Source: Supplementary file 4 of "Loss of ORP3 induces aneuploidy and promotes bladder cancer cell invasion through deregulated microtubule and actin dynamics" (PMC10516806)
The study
The authors lower or raise the level of ORP3, an oxysterol-binding-protein family member, in human urothelial and bladder cancer cell lines and test what it does in cell division, the cytoskeleton, migration and invasion.

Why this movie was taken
It belongs to a set of four movies used to track growing microtubule ends. The cell expresses EB3-eGFP (green), which marks the polymerising plus ends of microtubules. The file has no descriptive caption. From the file order it is probably a UMUC3 human bladder cancer cell carrying an empty vector (the control for added ORP3), but this is unsure; the other movies probably show UMUC3 with added ORP3 and Y235T urothelial cells with control or ORP3-targeting shRNA. Single panel, live imaging at 37 °C with a 63x objective, one frame every 3 s; printed clock 0 to 90 s. Scale bar 2 µm. The figure legend calls the measurements mitotic, but no cell stage is labelled in the frames.

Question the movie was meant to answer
How do EB3-marked microtubule plus ends move in this cell, and how fast?

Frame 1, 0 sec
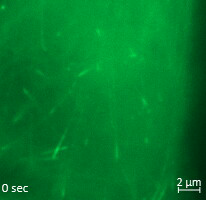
Microtubules are growing in this cell, and EB3-eGFP marks their tips. Each microtubule is a polar tube of αβ-tubulin, and its plus end adds GTP-tubulin. Known work shows that EB proteins bind the young lattice just behind that end and leave as the GTP is hydrolysed, so a growing tip carries a comet that disappears when growth stops. Comet speed therefore reports polymerisation rate, and the movie set asks whether ORP3 levels alter it. This cell is probably the empty-vector control.

Here many separate plus ends are polymerising at once, seen as streaks of roughly 1 µm over a diffuse haze that is probably unbound and out-of-focus EB3. Several streaks are brighter at one end, which suggests their heading, but one frame cannot prove direction. Fainter lines trail some comets, probably from weak EB3 binding along the older lattice, and microtubules cross where streaks overlap in the lower part of the cell. Near the cell margin, lines run roughly along the edge, perhaps microtubules deflected by the cortex. The ends point several ways, and no spindle pole or paired asters are visible. The array looks interphase-like, but this small field cannot rule out mitosis.

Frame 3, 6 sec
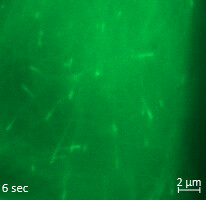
Plus ends are growing outward from the upper-middle part of the cell: tracked comets head left, down and toward the free margin, as expected if one organising centre, probably a centrosome out of focus, nucleates most of these microtubules. Their brighter ends lead, supporting the headings suggested earlier.

Growth rates differ. The comet heading almost straight toward the margin covers about 1.7 µm in 6 s (roughly 0.27 µm/s), while a leftward neighbour advances only about 0.5 µm. Tilt out of the focal plane could shorten some of these paths, but local tubulin supply or plus-end regulators may also differ.

Other tips are dimming. The long comet at the crossing slows and fades, and the oblique one near the middle becomes diffuse, consistent with pausing or catastrophe, or with leaving focus. New comets appear too: one runs along the faint line left by an earlier downward comet, suggesting a second plus end growing along the same microtubule track.

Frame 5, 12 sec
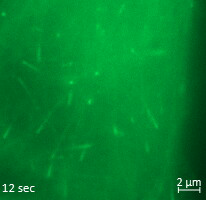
Most microtubules keep polymerising outward over these 6 s, and their EB3 tips hold nearly straight paths. Two downward-growing ends on the far side from the margin advance about 1.4 µm, and the oblique one beyond them about 1.5 µm (roughly 0.25 µm/s). The margin-directed end slows to about 0.17 µm/s while its comet dims and spreads. Slower GTP-tubulin addition would shrink its EB3-binding zone, but tilt out of focus would look similar.

In the lower part of the cell, a margin-directed end and a downward-growing end meet at a corner at 9 s, then both continue. They probably pass at slightly different depths. A comet also emerges beyond the older crossing, so the earlier fading there did not mark the end of growth along that track.

Another downward comet stops by 9 s and is gone by 12 s, consistent with catastrophe or focus loss. New puncta could be fresh nucleation or tips entering focus. The bright central punctum stays put, so it may be an end-on tip, a paused end or an EB3 cluster.

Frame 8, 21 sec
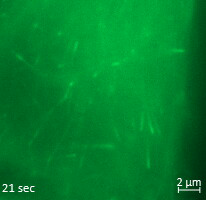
Growth stays persistent near the cell margin, where fresh plus ends follow older ones along similar paths. The upper margin-directed end advances about 1.8 µm in 9 s (0.2 µm/s) and nears the cell edge. Its comet sharpens again without a clear change in speed, so its earlier dimming was more likely tilt out of focus than a shrinking GTP-tubulin cap. The lower margin-directed end holds about 0.23 µm/s.

Beside the margin, the leading oblique end stalls and dims after 15 s, while two newer comets lengthen and grow behind and beside it. Several compact spots likewise become short streaks, and two then fade, as expected if steeply angled tips cross the thin focal plane.

One persistent spot stays in place while a comet extends from it toward the lower left, along the older oblique track. It could mark a nucleation or rescue site, or a microtubule bending into focus. The older end ahead slows to about 0.14 µm/s and fades, consistent with waning growth or focus loss.

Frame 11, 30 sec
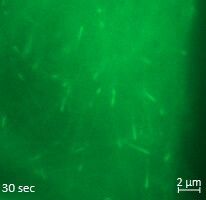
The plus-end population turns over while growth speed stays much the same. The steadiest downward end near the margin adds about 1.8 µm in 9 s (0.2 µm/s), and newly visible comets in the middle and toward the margin also run at roughly 0.2 µm/s from 27 to 30 s. Such similar rates suggest a shared tubulin supply and polymerase activity.

The upper margin-directed end reaches the cell edge and nearly stops, gaining only about 0.3 µm while its comet shortens and dims. This fits the cortex resisting tubulin addition as the EB3-binding cap decays, although tilt remains possible. Beside the margin, one oblique end stalls after 24 s and its comet is gone by 30 s, consistent with catastrophe or focus loss.

The lower horizontal comet stops and shrinks to a compact spot by 27 s. In the same frame a separate streak lies beyond it, angled downward, and then grows at about 0.3 µm/s while the spot stays behind. Both are present together, and the gap is too wide for one tip to cover in 3 s at any rate seen here, so the streak is most likely a second plus end rather than the same microtubule bending.

One upper comet grows steadily upward (0.16 µm/s) along a line that does not trace back to the upper middle, so a single organising centre there now looks too simple.

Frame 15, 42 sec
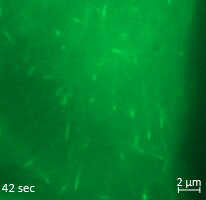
Near the margin, growth is slowing and turning along the edge, while deeper ends keep polymerising. The lower margin-directed end drops from about 0.16 to 0.06 µm/s and its comet dims as it nears the cell edge. Compression against the cortex would slow tubulin addition like this, though tilt could contribute. A second comet now follows along its track. Just above, the oblique end meets another comet, forming a Y at 36 s. By 42 s one streak points down, beside faint lines that curve along the margin, probably microtubules deflected by the cortex.

Away from the edge, a newly visible downward end grows at about 0.24 µm/s. Another, lower down, speeds from roughly 0.07 to 0.22 µm/s as its spot becomes a long streak. Faster growth would lengthen the EB3-binding zone, but a tip levelling into focus would look the same.

A second upper comet grows upward (about 0.13 µm/s), and another probably extends away from the margin, further weakening the single-organising-centre reading.

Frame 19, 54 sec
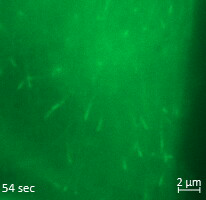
Several microtubules in the middle of the cell shift into fast visible growth, fanning outward from roughly the upper-middle region. Two compact EB3 spots barely advance until 48 s, then become streaks up to about 2 µm long whose tips run at roughly 0.24 µm/s. A paused end should lose its GTP-tubulin cap and EB3, yet these stay marked, so they were more likely growing steeply through the focal plane before levelling out; release from a brief pause remains possible.

Near the margin, one downward end holds about 0.2 µm/s until 51 s, then slows just short of where tracks converge by the cell edge, perhaps obstructed by other microtubules or the cortex. Of two ends reaching the lower horizontal track, one crosses and continues while its neighbour vanishes by 51 s, through catastrophe or focus loss. Crossing alone therefore does not stop growth.

The upper comet does move away from the margin (about 0.2 µm/s) before fading, confirming that not all microtubules share the outward polarity.

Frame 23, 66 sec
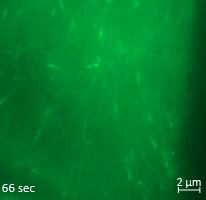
Plus ends keep elongating, now one behind another along shared paths. The long streak noted earlier resolves into two comets: the leader turns downward at about 0.2 µm/s while the follower gains only about 0.5 µm after 57 s. These are probably two microtubules in a loose bundle, or a second end growing along an older lattice, so that streak's length did not reflect one tip's growth alone.

Farther from the margin, three ends diverge. The oblique one quickens from about 0.16 to 0.27 µm/s until it leaves the field, and the horizontal one advances until about 60 s, then stalls and dims, consistent with pause or catastrophe. The downward one blurs broadly at 60 s, but a faint line along its heading reaches the follower's track by 63 s, so it probably kept growing slightly out of focus.

Left of the middle, a diffuse spot sharpens at 60 s into the brightest comet in the field, then hardly advances and loses about a third of its peak signal by 66 s. That fits slowing growth with a decaying cap, or a steep tip passing through focus.

Near the margin, an oblique end holds about 0.17 µm/s. A comet now lies beyond the convergence by the cell edge, so at least one end probably got through; the earlier obstruction was not a dead end.

A bright central spot, with a streak reaching leftward by 66 s, could mark nucleation or a microtubule bending into focus.

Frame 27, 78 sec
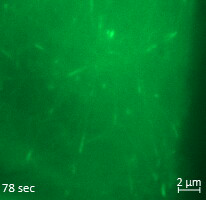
Plus ends now radiate in more directions from around the middle of the field. The streak by the central spot hardly advances until 69 s, then grows about 1.5 µm in 9 s (roughly 0.17 µm/s) and detaches, while the spot stays behind and fades. This fits nucleation or rescue there, or an unrelated end-on tip. By 78 s two comets run in line toward the upper margin, probably along a shared track, while another grows upward at about 0.15 µm/s. Several paths trace back roughly to the middle, so any outward-nucleating region may lie lower than I first placed it.

Polarity is still mixed: a lower-left spot becomes a streak growing back upward, then fades. Nearby, a downward end passes a slower, dimming oblique one at about 0.25 µm/s, so crowding does not necessarily stop growth.

Along the margin, one end creeps at roughly 0.1 µm/s, consistent with cortical resistance. An upper-middle spot brightens in place and becomes two-lobed, perhaps steep tips or a new nucleation site.

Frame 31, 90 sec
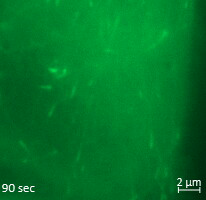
Fresh plus ends become visible left of the middle as older ones are lost. The leftward streak there creeps about 0.3 µm by 81 s and is barely detectable at 84 s, consistent with catastrophe or focus loss. Just ahead of its tip, a diffuse EB3 patch already visible at 81 s sharpens into a bright cluster by 87 s, and by 90 s it resolves into a short comet and a hooked one. Nearby ends grow left (about 0.15 µm/s) and downward (about 0.2-0.3 µm/s). Because the blurred patch came before the sharp cluster, several tips moving into focus fits better than nucleation at 87 s, though local nucleation remains possible; the hook suggests a bent microtubule.

The two-lobed upper spot lengthens into parallel streaks that creep upward and fade, favouring two steep tips over a fixed nucleation site.

Toward the upper margin, the leading comet fades by 87 s; its follower barely advances, then appears to bend upward, so a shared track does not fix an end's path. Tracks likewise split at the lower margin convergence, while an end above it holds about 0.16 µm/s.

At lower left, a tip grows up and outward from a crossing, so polarity stays mixed. No spindle has appeared in this field.

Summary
Microtubules in this cell grow by adding GTP-tubulin at plus ends, and EB3-eGFP binds the freshly added lattice, so each comet marks an end while it polymerises. From 0 to 90 s many ends grew at once and were continually replaced, with about 23 comets in view throughout, keeping the array dynamic. Early ends ran mostly outward from the middle and upper middle, at about 0.2-0.3 µm/s in their fastest runs (0-12 s). At the margin, one end nearly stopped (21-30 s), another slowed to 0.06 µm/s (30-42 s), and faint lines curved along the edge, probably microtubules deflected by the cortex. Some deeper ends kept growing while others stalled too. Several compact spots lengthened into moving streaks (42-54 s), most likely steep tips levelling into focus. Later, ends followed one another along shared paths (54-66 s) and some of these paths diverged (66-90 s). Upward and inward-moving ends showed that polarity was mixed. Comet loss fits catastrophe, pausing or focus loss. No spindle appeared, so the array looks interphase-like, though the small field cannot exclude mitosis; growth rates overlap between cell-cycle stages in other epithelial cells (PMC13322201), so speed does not settle it.

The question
Largely answered for this one cell. EB3-marked ends move in nearly straight runs of up to a few micrometres, with some bending, stalling or disappearing. Of 42 straight-moving comets followed for at least 9 s, 35 headed outward from the upper middle and 3 clearly the opposite way. During active runs ends advance at about 0.15-0.27 µm/s (roughly 9-16 µm/min), with short extremes near 0.3. Averaged over whole visible paths, stalls included, the median is lower, about 0.11 µm/s (7 µm/min; middle half 0.09-0.14). The intervals 0-12 s and 42-54 s show sustained growth best; 21-42 s shows slowing at the margin. Tilt out of the focal plane makes some speeds too low, and in HT1080 cells speeds in successive short intervals are uncorrelated (PMC8606533), so single-step changes deserve little weight. EB3 does not report shrinkage, so catastrophe rates remain unknown. One cell, probably the empty-vector control, cannot show whether ORP3 changes growth: the study's three sister movies, followed the same way, give medians of 0.10-0.15 µm/s with overlapping ranges.

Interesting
1. Ends repeatedly follow earlier paths (6, 21 and 54-66 s), although paths can later split. Loose bundles, or growth along existing microtubules, could guide them. Repeated paths are fairly certain; the mechanism is not. Imaging EB3 with labelled tubulin by TIRF or super-resolution would test it, with bundling factors such as PRC1 depleted.

2. Individual ends slow as they reach the cell edge, but the slowing is confined to the last 1.5 µm (median about 0.07 µm/s) and rests on few comets. Ends 1.5-3 µm from the edge are among the fastest (0.15 µm/s), and about a fifth of steps deeper in the cell are also near zero. Cortical compression or local regulators could act at the edge; in 3T3 fibroblasts growth is nearly uniform across the cytoplasm (PMC6698575). Confidence is low to moderate, because tilt remains possible. Fast 3D imaging, then softening cortical actin or depleting CLASPs, would separate these.

3. Most ends radiate from around the middle, yet a few grow inward, and several ends appear together left of the middle (84-90 s). Non-centrosomal nucleation, perhaps at Golgi membranes (PMC4639703) or cytoplasmic foci like those in 3T3 cells (PMC6698575), could explain this. Confidence is low, because a blurred EB3 patch preceded the cluster, which favours shared entry into focus. Co-imaging γ-tubulin, centrosome and Golgi markers during nocodazole washout would test it.

